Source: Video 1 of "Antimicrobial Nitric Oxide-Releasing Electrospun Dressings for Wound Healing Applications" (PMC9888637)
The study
The authors make electrospun membranes from blends of polycaprolactone (PCL) and gelatin, crosslinked with genipin, with or without a tethered nitric oxide (NO) donor, as candidate wound dressings, and test their effects on bacteria and on human skin cells.

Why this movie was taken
It is one of a set of gap assays comparing membrane extracts with an untreated control. P25 is 25% PCL and 75% gelatin, here without the NO donor. The membrane was soaked in culture medium for 24 h and only that medium was put on the cells. The cells are HaCaT human keratinocytes, a single clone stably expressing GFP (green, marks the cells). They were seeded in a two-well insert; removing it leaves a cell-free gap. Live fluorescence microscopy, 10x objective, one image every 30 min over 16 h (33 frames). Single view: a vertical strip with black borders either side. No scale bar or clock is seen in the frames checked.

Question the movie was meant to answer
What do keratinocytes beside a cell-free gap do over time in medium conditioned by this membrane?

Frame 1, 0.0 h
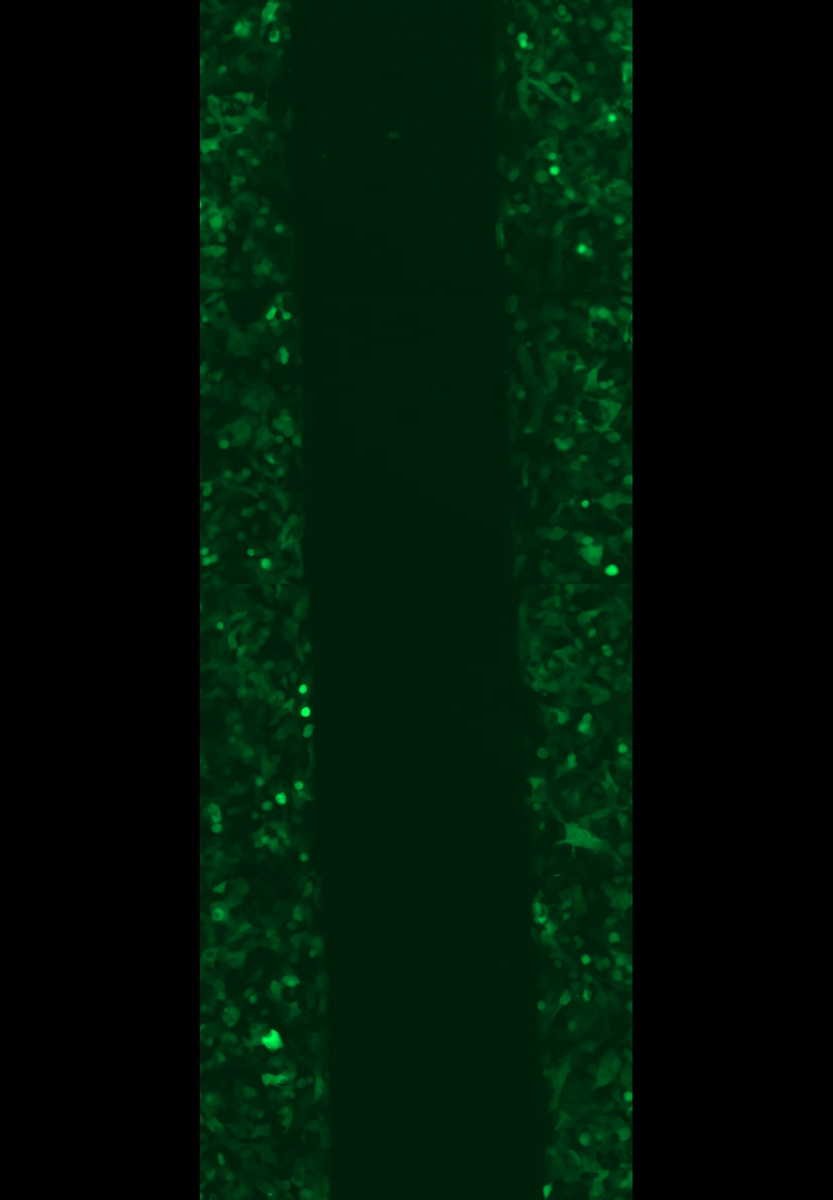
Two sheets of HaCaT keratinocytes face each other across a strip of bare substrate, at rest before any visible invasion. The margins are nearly straight because the insert wall moulded them; no cells were torn, so the main cue here is free space rather than injury. Only a couple of faint objects, probably stray cells or debris, lie in the gap.

Keratinocytes in a sheet are held together by cadherin junctions and desmosomes and anchored to the substrate by integrins. In other epithelial gap assays, cells that lose neighbours on one side polarise toward the space, extend Rac- and Arp2/3-driven lamellipodia, and pull followers along through their junctions, with EGF receptor–ERK signalling sustaining the advance. The test is whether that programme runs in medium conditioned by the PCL/gelatin membrane, which could carry released gelatin or genipin residues but has no NO donor.

GFP fills the cells unevenly although they are one clone, probably through variable expression and cell thickness: small, bright, round cells may be loosely attached, dividing or dying, while broader, dimmer ones are spread. Many cells at the margin are very dim, so the true front lies slightly ahead of the bright cells. No clear protrusions cross it yet.

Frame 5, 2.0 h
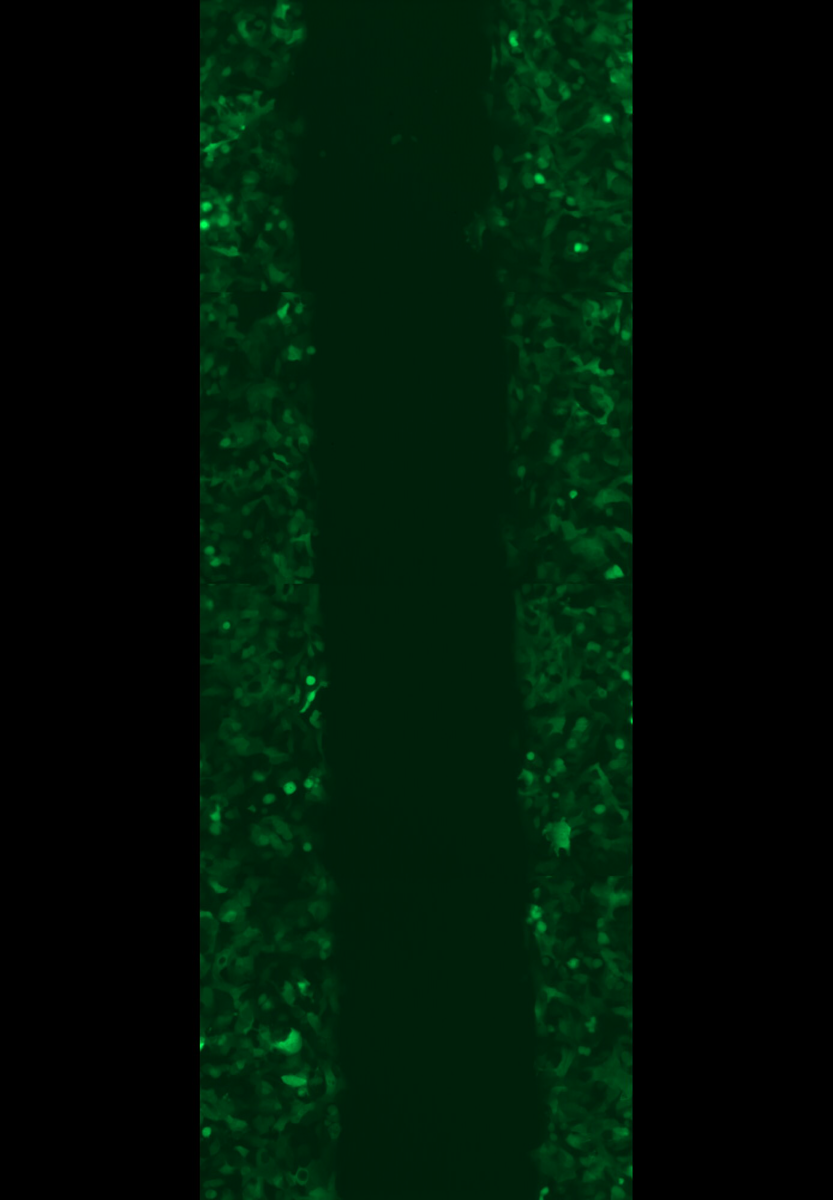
Both keratinocyte sheets have begun to move into the gap, which is about 7% narrower, so the medium conditioned by the membrane does not prevent migration from starting. The margins barely move in the first half hour and then advance gradually, as expected while edge cells polarise. Both sheets gain about equally: the left seems to lead, but a stray object in the gap shifts the same way, so that difference is mostly stage drift.

On the left, the cells move as a connected sheet: a bright cell several rows back, broad in front and with a thin tail behind, travels toward the gap faster than the margin beside it. Followers are therefore probably crawling themselves as well as being pulled through their junctions. The very dim rim ahead of them is probably thin, spread lamellae.

On the right, a small group of cells near the top pushes ahead of its neighbours, possibly an early leader group. At the left margin, one of two bright round cells elongates from about 1 h, so it was viable and poorly spread, or had just divided, rather than dying.

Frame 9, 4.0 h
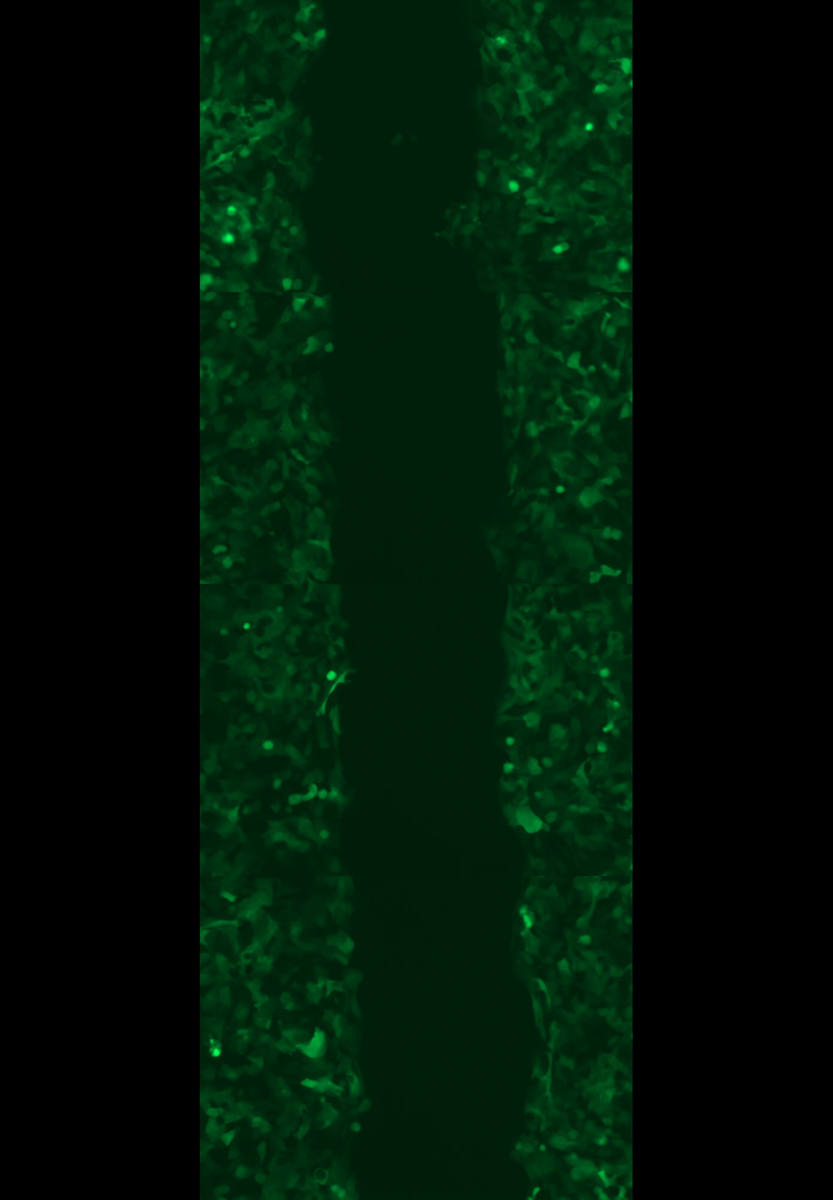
Both keratinocyte sheets keep advancing at about twice their earlier pace: the gap loses about another sixth of its width, leaving it roughly a quarter narrower than at the start. Stray objects in the gap hardly move, so the closure is not stage drift, and the left sheet advances only slightly more than the right.

Followers are active. On the left, the bright crescent-shaped cell keeps pace with the margin, while the compact cell next to it stretches toward the gap with a ragged front, as expected of a cell crawling on its own protrusions. On the right, a broad bright cell outpaces the margin and nearly reaches it, so neighbours can exchange places while the sheet stays connected.

The upper right group extends its lead and becomes spikier, strengthening its reading as leaders. Lower on that side, cells elongate along the edge from about 3 h, possibly under margin tension. One fragmented bright cell far behind the left margin may be dying.

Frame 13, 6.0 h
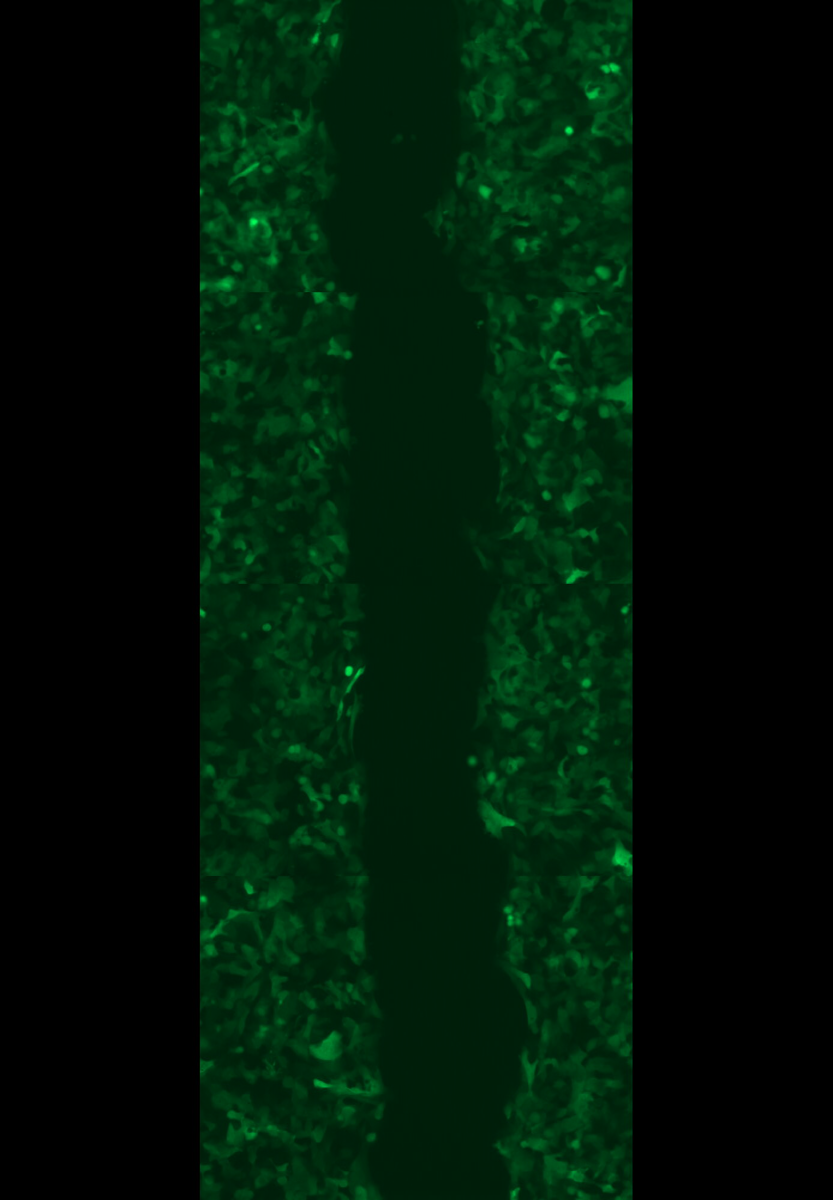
Both keratinocyte sheets advance steadily, the left slightly faster, and the gap loses about another fifth of its width, leaving it roughly 40% narrower than at the start. The pace resembles the previous two hours, so migration has probably settled into a sustained phase in this medium.

The upper right leader group no longer extends its lead: its thin projection gives way by 5 h to a broad, dim fan, probably a lamellipodium, whose tip then nearly stalls while the margin beside it catches up. Another dim point pushes ahead about halfway down that side, so leadership seems local and temporary. The broad bright cell lower down reaches the margin, trailing a tapered tail, showing that a follower can join the front.

The fragmented cell behind the lower left margin vanishes by 5 h, as does one of two bright round cells higher up. Lysis or detachment would explain both, but neighbours keep advancing, so such losses look isolated rather than general toxicity.

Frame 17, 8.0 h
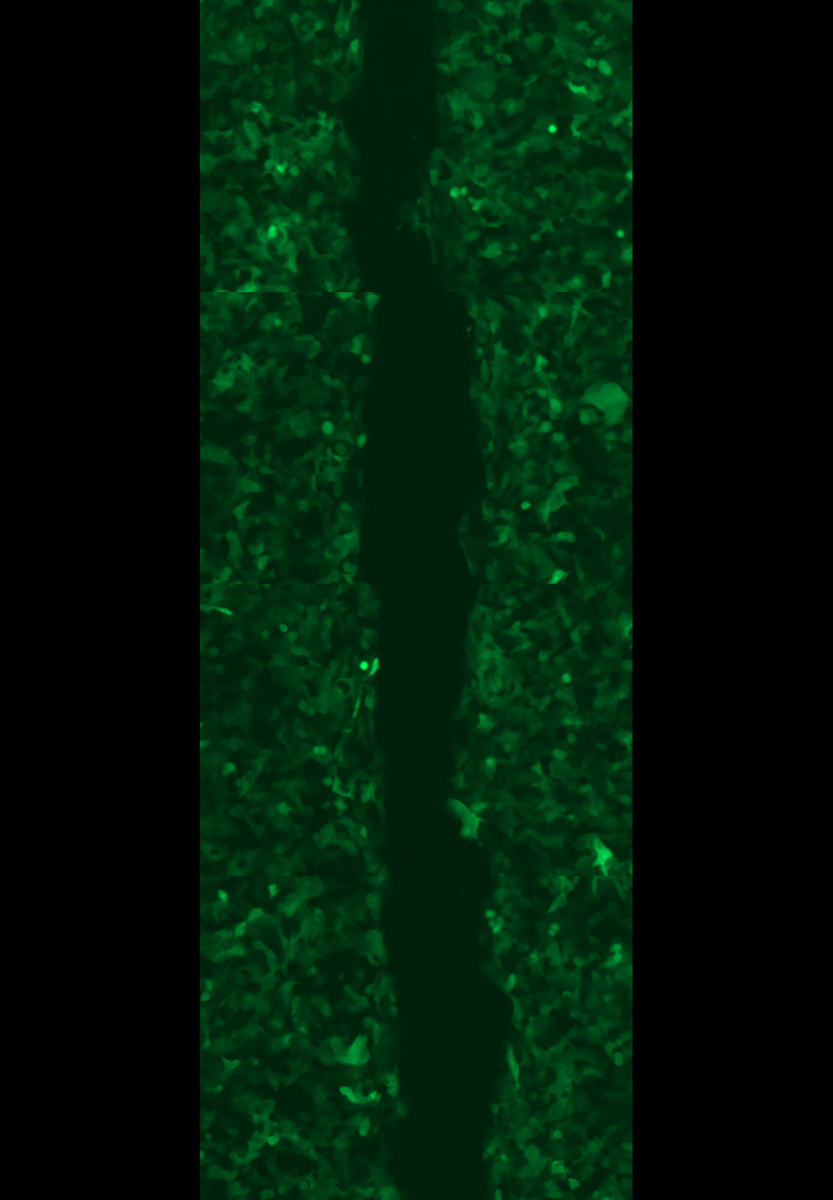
Both keratinocyte sheets keep moving at about the same absolute pace and contribute almost equally. The gap loses roughly another 30% of its remaining width and is nearly 60% closed, so this medium sustains migration well past its onset.

Movement extends deep into the sheets. A very large, broad cell far behind the right margin comes fully into view as it travels toward the gap, and the crescent-shaped cell on the left still keeps pace with its margin.

The former follower on the right now acts as a leader, stretching a pointed front into the gap. A round cell just ahead of the margin meets this front by 7.5 h and is no longer distinct by 8 h; it may have spread, joined the sheet or detached.

The upper right leader group advances again. A bright cell just behind it rounds into a sphere by 7 h and is a close pair at 8 h, probably a division within the moving sheet. The right margin moves most slowly just above its middle, well below these leaders, where the gap is now widest; the concave edge lower down has also fallen behind. Fewer local leaders or edge tension could explain both.

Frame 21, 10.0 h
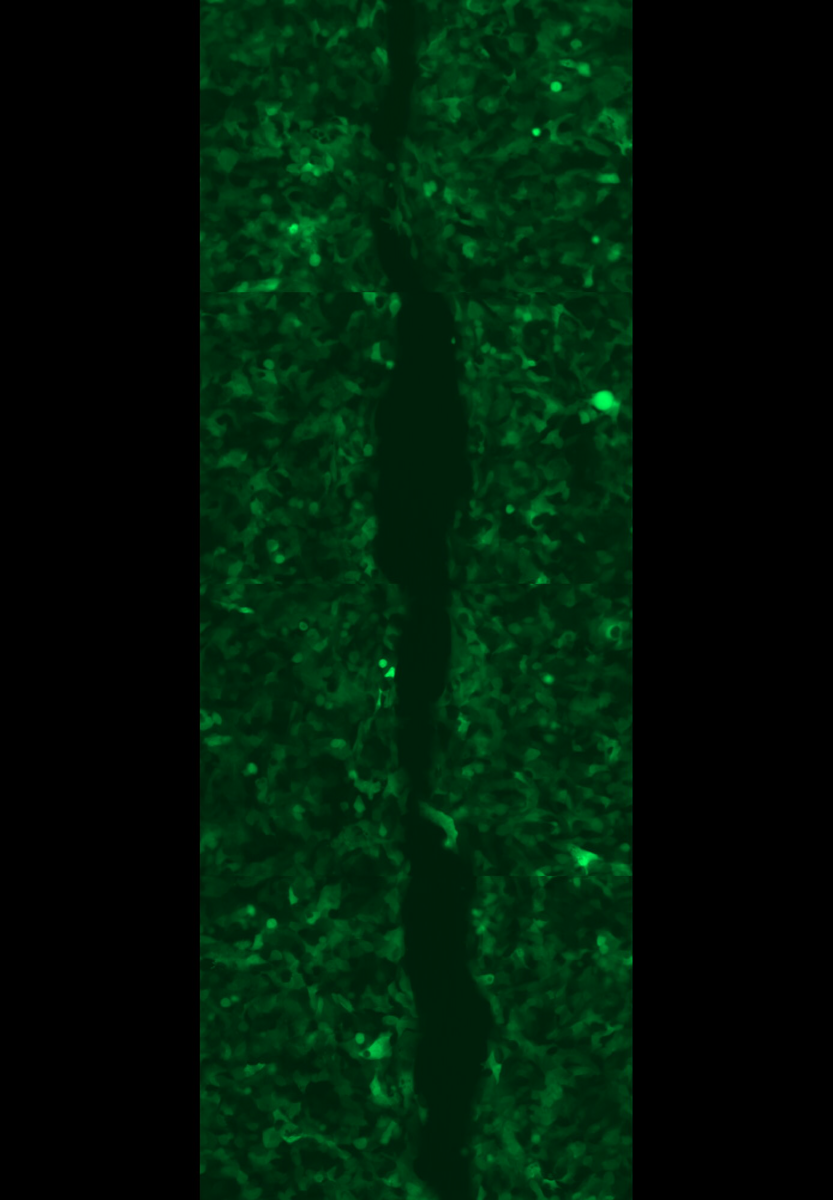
The two keratinocyte sheets are starting to meet: the gap loses almost half of its remaining area and is now more than three-quarters closed. The absolute pace is at least as fast as before, so the sheets show no sign of tiring.

Closure is becoming uneven. The upper right leader group sends thin processes across to the left margin, and faint GFP now spans the strip there, so very thin lamellae are probably making first contact. The leader lower on that side stretches into a slender arc whose tip nearly reaches the opposite cells. Between these narrow points, the sheets still face open stretches: the widest is just above the middle, where both margins have advanced least, and another lies along the slow concave edge at lower right.

The very large cell behind the right margin rounds up and brightens by 8.5 h, as its GFP-filled body thickens, above a dimmer, flat neighbour. It is still round at 10 h, without visible division: prolonged mitosis or detachment before death are both possible. On the left, the persistently round cell moves with the margin, probably carried passively, while its elongated neighbour shortens into a wedge.

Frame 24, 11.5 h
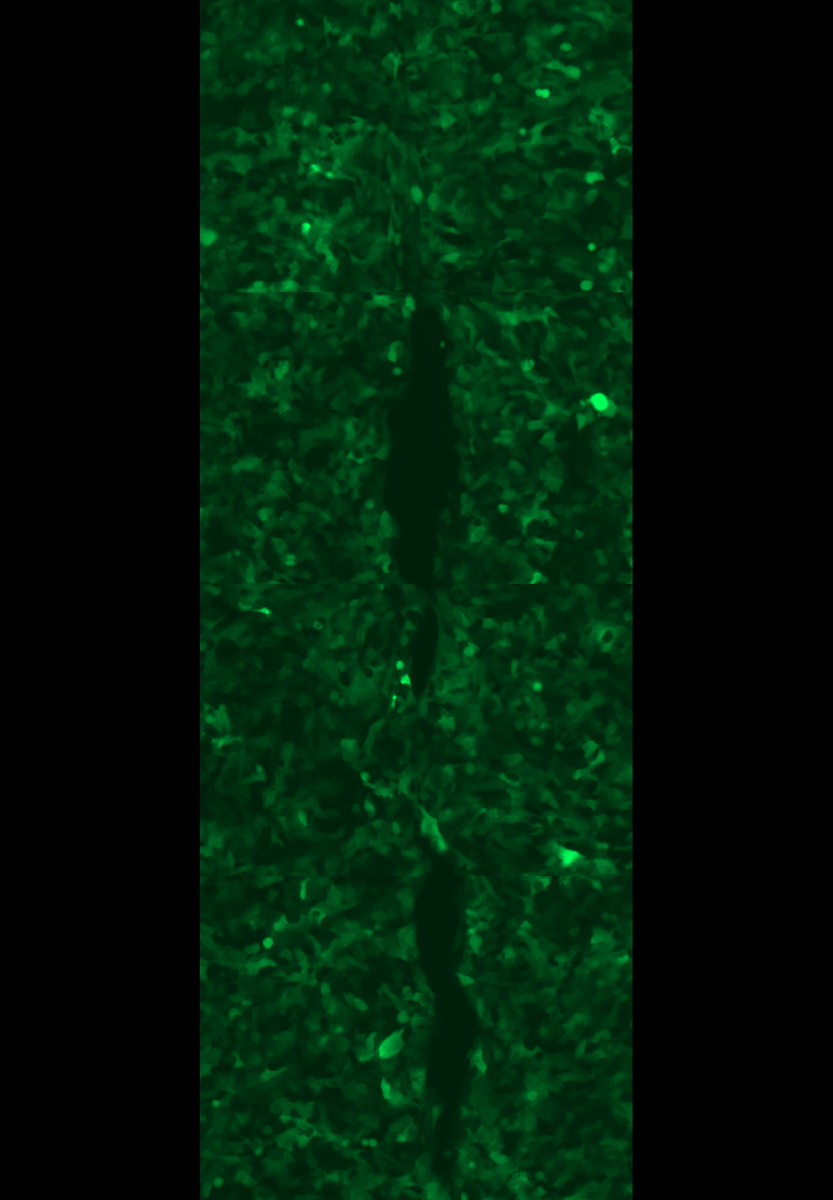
The two keratinocyte sheets make contact and fuse along much of the front. The strip loses more than half its remaining area and is now about 90% closed. By 10.5 h the upper leader group has bridged to the left sheet, and by 11 h the stretch above it has sealed. By 11.5 h, cells there lie elongated along the seam, probably forming cadherin junctions as contact inhibition damps their protrusions.

The slender leader lower down follows almost at once: its dim front reaches cells on the left between 10.5 and 11 h, after which its body shortens and broadens instead of advancing, as neighbouring cells close the strip above it. Contact thus leaves separate, lens-shaped pockets that narrow from both sides. Crawling could explain this; an actin cable around each rim is possible but unseen.

Far behind the upper right margin, a bright elongated cell that became a sphere at 10 h splits into a doublet at 11.5 h, the sequence expected of mitotic rounding and division. The very large cell stays round and undivided after three hours, making ordinary mitosis less likely.

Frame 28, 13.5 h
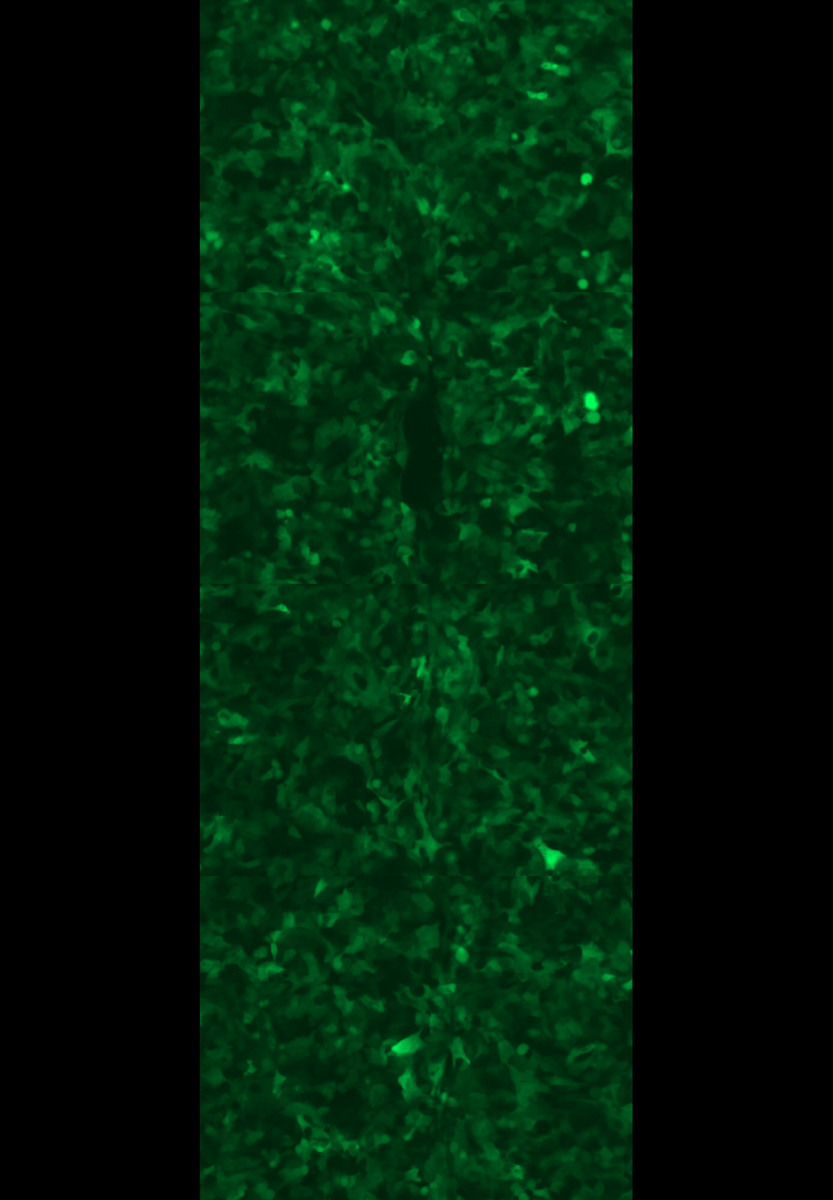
The two keratinocyte sheets have nearly become one monolayer: less than 2% of the original gap remains, almost all of it in a single narrow pocket above the middle. The small central pocket seals by about 12.5 h. In the lower opening, right-hand cells meet the left sheet at about the same time, splitting it in two, and both halves close by 13.5 h, including beside the formerly slow concave edge.

The last pocket was the widest because the margins had advanced least there; its sides approach while its ends seal, consistent with crawling plus zipper-like junction formation. Cells behind closed stretches still shift, so contact has not stopped movement throughout the sheet. Thin dark seams may be dim, flattened cells or tiny residual gaps.

The very large round cell is still undivided. Granular fragments appear beside it from about 12 h, and the dimmer neighbour beneath it rounds up at 13.5 h, so what looks like a second lobe is probably another cell. The daughters of the upper right division stay joined as they flatten. A different bright cell below them becomes a smooth sphere from about 12 h, probably entering mitosis.

